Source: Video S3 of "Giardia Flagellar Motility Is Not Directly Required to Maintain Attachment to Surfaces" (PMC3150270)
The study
The authors alter flagellar beating in live Giardia intestinalis trophozoites (strain WBC6; flattened teardrop cells about 15 µm long with four pairs of flagella) and test how well they attach to surfaces.

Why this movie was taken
To examine the ventral flagella in cells carrying alpha2-annexin::GFP, or overexpressing a doxycycline-induced mutant form (D122A, D275A) intended to act as a dominant negative. Clips A (alpha2-annexin::GFP), B and C (mutant) appear to follow one another rather than sit side by side. Grey views are DIC (live cells in glass-bottom dishes). The last frame is instead green on black, labelled as mutant cell #2; green is the GFP-tagged annexin, reported earlier to localize to the ventral flagella. The methods give 36-45 images per second for live flagellar imaging; playback speed is unknown and many frames are repeats. No scale bar or readable clock is seen in the two frames checked.

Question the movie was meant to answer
How do the ventral flagella beat in each strain, and does the mutant annexin alter their beat?

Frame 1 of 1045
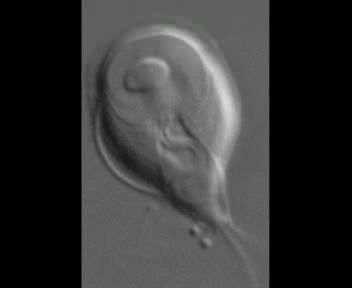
This Giardia trophozoite appears to be held ventral side toward the glass, the posture it uses to cling to a surface. The ventral disc, a spiral microtubule sheet, fills the broad anterior half, and the rounded relief near its centre is probably the bare area. The cell body narrows toward the tail, where caudal flagella trail away. Of the four pairs (anterior, posterolateral, caudal and ventral), the ventral pair is the subject here. Its axonemes leave the cell just behind the disc, and the stacked, curved ridges there are probably these flagella caught in mid-wave, bent several times within a short distance.

In other work, dynein-driven sliding of axonemal microtubules makes these flagella beat almost continuously, even in attached cells. One long-standing hypothesis holds that this beat pumps fluid from beneath the disc and generates suction. Alpha2-annexin, a calcium-dependent membrane-binding protein, has been localized to both the ventral flagella and the ventral disc (PMC3243723), so a dominant-negative form might disturb the flagellar waveform and test whether attachment needs it, though a direct effect on the disc would have to be excluded.

This opening cell is presumably from the alpha2-annexin::GFP clip, the comparison for the mutants. It looks intact, with a smooth outline and a well-defined disc. The bends suggest active beating, but a single frame cannot show motion, frequency or firm attachment.

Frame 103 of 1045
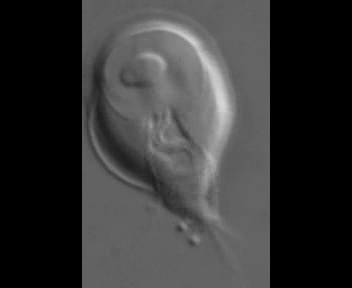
The ventral flagella of this control cell are beating, confirming the activity inferred earlier; the on-screen name identifies it as alpha2-annexin::GFP. The cell's early stillness is probably a held title image rather than a pause, because the flagella change shape once the title goes. Just behind the disc, their stacked bends are redrawn, first into deeper, nearly parallel curves and then into a tighter loop. That is what bends travelling along the axonemes would produce, and the similar curvature of neighbouring ridges suggests the pair beats roughly together. These views are too sparse, and compression too blurring, to give direction or frequency.

The tail swings sideways while the disc at first stays put, so the posterior flexes about an anterior hold, probably driven by the caudal flagellar axonemes. The two nearby particles follow the tail, so they are probably stuck to it. Later the disc shifts slightly too, without losing its outline: a small slide or stage drift would explain this, and detachment is not evident.

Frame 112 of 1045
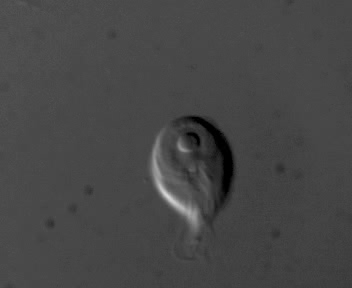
The control cell keeps beating its ventral flagella while its disc moves very little. Over its last views, the bends behind the disc open, blur and re-form, yet the disc rim and bare area shift forward by well under one per cent of body length. Together with the earlier shift this adds up to about two per cent, all in one direction, so a slow forward slip is possible; with no fixed object beside the cell, stage drift is equally possible. Either way, the beat goes on without the anterior body lifting or turning, which fits continued attachment.

A different trophozoite then replaces it, so the sudden change is a cut between cells, not a response. From the clip order this is probably the first mutant-annexin cell, though no label confirms it. Its smaller apparent size and reversed relief come from the imaging. The disc and round bare area look intact. Behind them, the ridges run lengthwise toward the tail rather than in stacked, crosswise bends, and faint flagella loop beyond the tail. Those ridges may be ventral flagella with shallower bends, as a disturbed beat would give, but a single phase of a normal beat or a different focus could look similar. The trailing loop could be ventral or caudal flagella.

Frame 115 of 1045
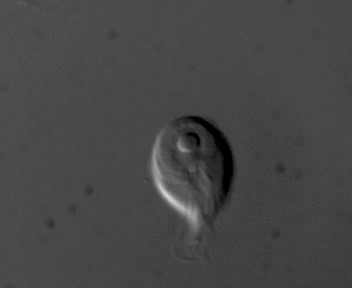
This trophozoite shows no visible change. The disc, the lengthwise ridges behind it and the faint flagellar loop beyond the tail all keep the same shape and place. This stillness is not evidence that the mutant annexin has stopped the ventral flagella. Every flagellum looks frozen at once, including those free beyond the tail, and the surrounding particles hold still too, so a repeated image at the start of the clip is the likeliest explanation, as with the control's opening. A real arrest of the ventral pair alone should leave the other flagella moving. Whether the ridges are shallow, disturbed bends or one phase of a normal beat therefore stays open until this cell is seen in motion.

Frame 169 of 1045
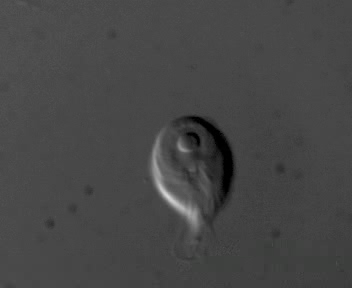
This trophozoite is now identified by the on-screen title as mutant-annexin cell #1, confirming the earlier guess, and the authors describe its ventral flagella as having "decreased amplitude". That is their reading, not yet something the movie shows: the disc, the lengthwise ridges and the trailing flagella keep the same shape, as do the surrounding particles, so this is still a held image rather than a paused beat.

Decreased amplitude would mean that the axonemes still bend, but less far to each side, which is different from stopping or beating more slowly. The straighter ridges behind the disc fit that, though one phase cannot establish it. The mutation replaces two aspartates, probably calcium-binding residues, so the altered annexin may bind the flagellar membrane abnormally and compete with the normal protein. That could weaken links between membrane and axoneme, stiffen the flagellum or disturb local calcium control of dynein; nothing here separates these possibilities.

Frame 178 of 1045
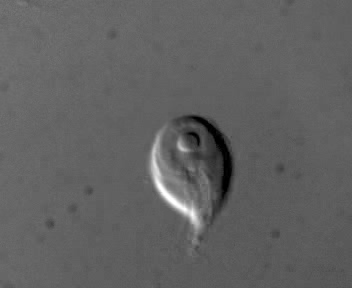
The flagella of mutant cell #1 are moving, which supports the earlier reading that its stillness was a held image rather than an arrest. Once the title clears, the loop beyond the tail breaks up and gives way to a narrow trail in line with the body, so the flagella there have swept to a new position or out of focus. They may be ventral or caudal.

Behind the disc, the lengthwise ridges shift and straighten slightly but never stack into the deep, crosswise bends seen in the control. If these ridges are the ventral flagella, their axonemes are still active but bend less far, which fits decreased amplitude. This covers only a few distinct views, and compression blocks break up the ridges, so a full beat cycle is still needed to judge it.

The disc rim and bare area keep their place while the flagella move, so the anterior body shows no sign of sliding or lifting. Attachment therefore seems to persist, at least briefly, despite the apparently shallower bends.

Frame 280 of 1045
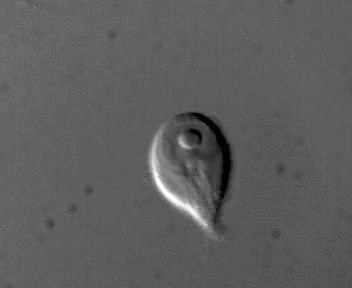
Mutant cell #1 bends its tail sideways while its anterior end keeps hold of the glass. The tail swings away from the body's midline, partly returns and swings out again, so this is repeated flexion rather than a lasting change of shape. The force probably comes from the caudal axonemes, which run lengthwise inside the cell, and their complex of associated microtubules. Fine filaments beyond the tail are redrawn from view to view, so flagella there are still moving.

Early on, the disc and bare area shift forward very slightly, then hold. Background particles stay put, so this is probably a small slide or body flexion, not stage drift or detachment.

Behind the disc, the ridges remain nearly straight in every view and tilt with the tail. That fits ventral flagella beating with decreased amplitude, but earlier notes underweighted an alternative: some ridges may be the internal caudal axonemes, whose movement would simply follow the bending body. These views sample the beat too sparsely to measure frequency.

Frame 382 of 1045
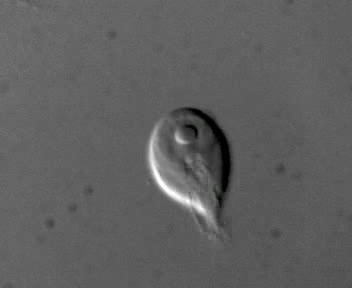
Mutant cell #1 still drives a flagellum alongside its tail. A thin curved filament leaves the body where it narrows, bows out beside the tail and turns back toward the tip. The bow is wide, then narrow over several views, then wide again and finally less distinct, as repeated beating would produce. It could be the free end of a ventral flagellum crossing the cell edge, or a posterolateral one, since those emerge near there. If it is ventral, bending persists toward the tip even though it looks shallow behind the disc.

There, the ridges stay mostly lengthwise, with small ripples at the end but none of the control's deep stacked bends. The ripples suggest low-amplitude ventral beating, although compression may contribute.

Late in the interval, the disc and bare area move forward and slightly sideways by about five per cent of body length while background particles stay fixed. As they do, the tail leans further out by about eight per cent of body length, in the opposite sideways direction. The cell is therefore probably sliding and pivoting a little over the glass as its posterior flexes, rather than detaching.

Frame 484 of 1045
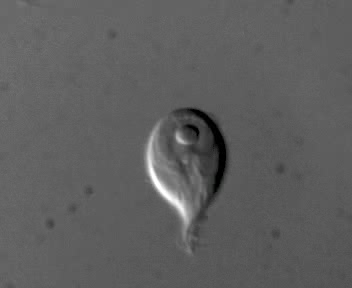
Mutant cell #1 now straightens its posterior body while its front end keeps its grip. The tail stays bent to one side at first, then swings back at an increasing pace, ending as a narrow extension almost in line with the disc. The bare area and anterior rim barely move and background particles stay fixed, so the hinge lies behind the attached region, and the earlier forward creep does not continue. The caudal axonemes and their microtubule complex probably drive this swing, either actively or by relaxing from a bend.

The lengthwise ridges turn with the tail, which strengthens the possibility that some are caudal axonemes inside the body rather than ventral flagella. They still form no deep, stacked bends like the control's. Beside the tail, the bowed filament shifts between views, then loses its clear outline by the end, so some flagellum keeps moving. Reduced ventral amplitude remains plausible, but tail bending should not be counted as ventral beating.

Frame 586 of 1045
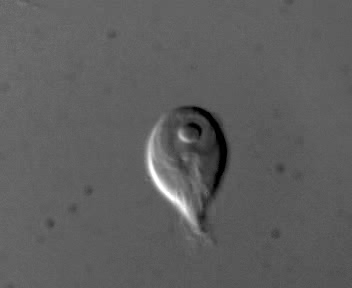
Mutant cell #1 keeps flexing its tail while its disc stays attached. The tail swings to one side, returns almost to the midline, then swings back to the same side. The straightening described last time therefore looks like one stroke of repeated flexion, probably powered by the caudal axonemes and their microtubule complex, rather than a bend simply relaxing.

As the tail returns, the front rim and bare area move forward by about two per cent of body length, then partly settle back, while background particles stay fixed. The attached body may be tugged or stretched slightly by the flexing tail, with no sign of release.

Fine filaments appear on both sides of the tail early on, then fade and re-form as a frayed tuft, so free flagella are still moving. Behind the disc, the ridges show only small ripples and tilt with the tail. That still fits low-amplitude ventral beating, but cannot separate ventral flagella from internal caudal axonemes.

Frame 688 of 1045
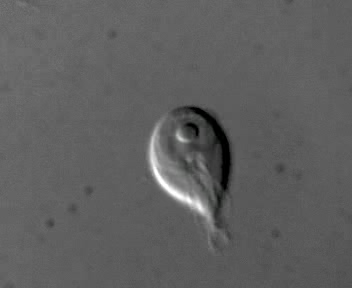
Mutant cell #1 bends its tail out again in steps and ends by holding the bend. The base of the tail swings quickly to the side the tip already leaned, by nearly a tenth of body length, gives back part of that lean twice, then moves out further and stays there with only small wavers. The caudal axonemes and their microtubule complex are probably re-driving and then sustaining the bend. The rear of the disc region bulges slightly the same way, while the bare area and front rim stay nearly in place, so the anterior grip persists.

While the tail is steadiest, the ridges behind the disc still separate, blur and sharpen again. This modestly favours some of them being ventral flagella beating shallowly rather than internal axonemes carried by the tail, although compression could contribute. They remain oblique and lengthwise, without the control's deep stacked bends, consistent with reduced amplitude.

Free flagella also keep moving: a filament loops beside the tail early, another bows out from the opposite flank late, and the tuft at the tip ends as a small fork or loop. Their identity remains uncertain.

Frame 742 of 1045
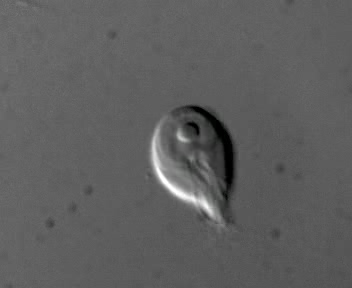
Mutant cell #1 deepens the bend it was holding, and does so in one quick step. The tail first eases back slightly, returns to its lean, then jumps further to the same side by about six per cent of body length and stays there. The caudal axonemes and their microtubule complex are probably bending the posterior actively, since a relaxing tail should drift back toward the midline, and a fast step followed by a hold suggests a stroke rather than slow creep. The flanks shift with the tail while the bare area and front rim barely move, so the body is flexing or pivoting minutely about an intact anterior grip.

Free flagella keep beating through this step. The forked tuft beyond the tail collapses, trails out again as fine filaments, then almost disappears, probably swept alongside the tail or out of focus. Midway, filaments bow out from both flanks where the body narrows; they could be posterolateral flagella or the free ends of the ventral pair.

Behind the disc, the ridges separate and merge but stay oblique and lengthwise. This remains compatible with shallow ventral beating, without proving which ridges are ventral flagella.

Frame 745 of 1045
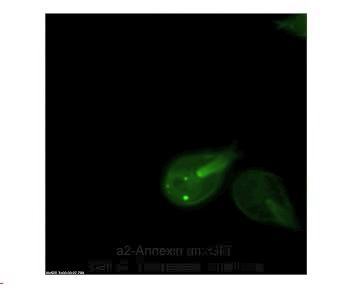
Mutant annexin-GFP now shows where the protein lies in a different trophozoite, after a cut from cell #1; the incoming title reads "a2-Annexin" and, from the clip order, this is mutant cell #2. The protein is concentrated in a nearly straight band that starts abruptly behind the disc region, then fades and nearly doubles in width toward the tail. That is the path of the ventral flagella, so the mutant form probably still reaches its usual flagellar site, as a dominant negative would need to, although caudal axonemes follow a similar course. Annexin has also been reported on the ventral disc (PMC3243723), but no disc stands out here from the fainter signal filling the cell body.

The band shows no sideways waves, which would fit low amplitude, but bends averaged during the exposure could also give a smooth blade that spreads toward the flagellar tips. The bright anterior spots may be vesicles or aggregates of excess protein. A dimmer neighbour has a weaker band in the same place, probably reflecting lower expression or a different focus. The cells do not move after the cut, but these few views are too short to say whether they are still or the image is held.

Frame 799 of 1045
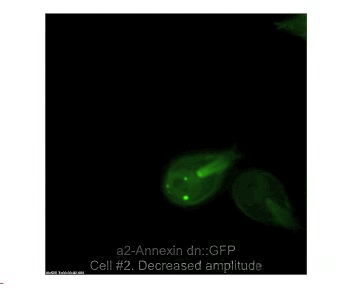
Mutant cell #2, now named on screen as a2-Annexin dn::GFP with "decreased amplitude", stays still while fine flagella at its tail tip keep moving. The tip shows a fork of two faint filaments, loses one prong, then regains it, and the tiny time stamp runs on by probably one and a half seconds, so this is live footage playing under the title.

The annexin-GFP band behind the disc region barely changes: its front end stays fixed and no sideways wave passes along it, although its midline wavers by about one per cent of cell length toward the tail. If this band is the ventral pair, the mutant protein sits on flagella that bend little, as the authors report, with what movement there is growing toward the tips. However, only about ten new images appear for each second on the clock, too few to follow a fast beat, and bends averaged within each exposure could look the same. Signal along the internal caudal axonemes is another possibility. The faint forked filaments may be caudal flagella, whose motion would say nothing about the ventral beat.

The bright anterior spots keep their places, so they are probably anchored aggregates or vesicles, and neither cell slides, consistent with continued attachment.

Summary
Giardia grips a surface with its microtubule ventral disc while dynein-driven axonemes move the flagella and posterior body. In the alpha2-annexin::GFP cell (frames 1 to about 112), the ventral flagella form deep, stacked bends just behind the disc; once the held opening ends, near frame 61, these bends open and re-form while the disc shifts forward only about two per cent of body length. In mutant cell #1 (about 112–742, held still until about 173), the ridges behind the disc stay nearly straight and lengthwise, with small ripples. The tail flexes repeatedly (178–742), probably driven by the caudal axonemes, and free flagella keep moving. The disc creeps forward in three short steps (about 173–195, 335–370 and 550–572), totalling eight to nine per cent of body length, and never visibly releases. In mutant cell #2 (from about 745 to the end), annexin-GFP marks a nearly straight band along the expected ventral flagellar path that widens toward the tail, with no visible travelling wave. Brief defocused views at 901–911 appear to carry earlier clock readings, so they are probably out of sequence, and the signal fades toward the end, most likely by bleaching. In this clip about 32 frames pass per clock second; the grey clips carry no clock.

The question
The movie answers partly. The control's ventral flagella beat with deep bends (61–111). Mutant cell #1 moves its flagella but shows only shallow bends behind the disc (175–742), and the annexin-GFP band in cell #2 stays nearly straight (745–1045). Both fit the authors' label, "decreased amplitude". However, the difference is mainly a visual one: crosswise ridges are more common in the control, but the ranges overlap, and neither frequency nor amplitude is measured. Some ridges, or the band, may be internal caudal axonemes. The GFP clip gives only about ten new images per clock second, so exposure blur and sparse sampling could hide bends. In a companion TIRF movie of the same mutant, some flagella still form curved loops. One control and two labelled mutant cells, imaged differently, cannot establish a strain effect. Cell #1 stays in place apart from small steps, but its grip strength is untested.

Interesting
First, mutant cell #1 swings its tail repeatedly while its disc advances only in rare small steps (173–572) and then hardly at all. The attached region may be mechanically isolated from most posterior bending, with occasional slips. I am confident of the swings and steps, less so of isolation. Tracking disc and tail together, with traction or interference-reflection imaging, would test it.

Second, the annexin-GFP band in cell #2 nearly doubles in width toward the tail, and its midline wavers more there than at its fixed front (753–899). That could be the time-averaged envelope of flagella that still beat, or simply two axonemes diverging. The widening is clear, its cause a guess; short exposures at over 100 images per second would separate them.

Third, bright annexin-GFP spots keep their places in the anterior of cell #2 (745–799), and the neighbouring cell carries a dimmer band in the same position. The spots could be aggregates, vesicles or membrane-bound annexin, and expression probably varies, though focus may contribute. If the mutant acts by dose, amplitude should fall as GFP rises; doxycycline titration with comparison to alpha2-annexin::GFP cells would test it.

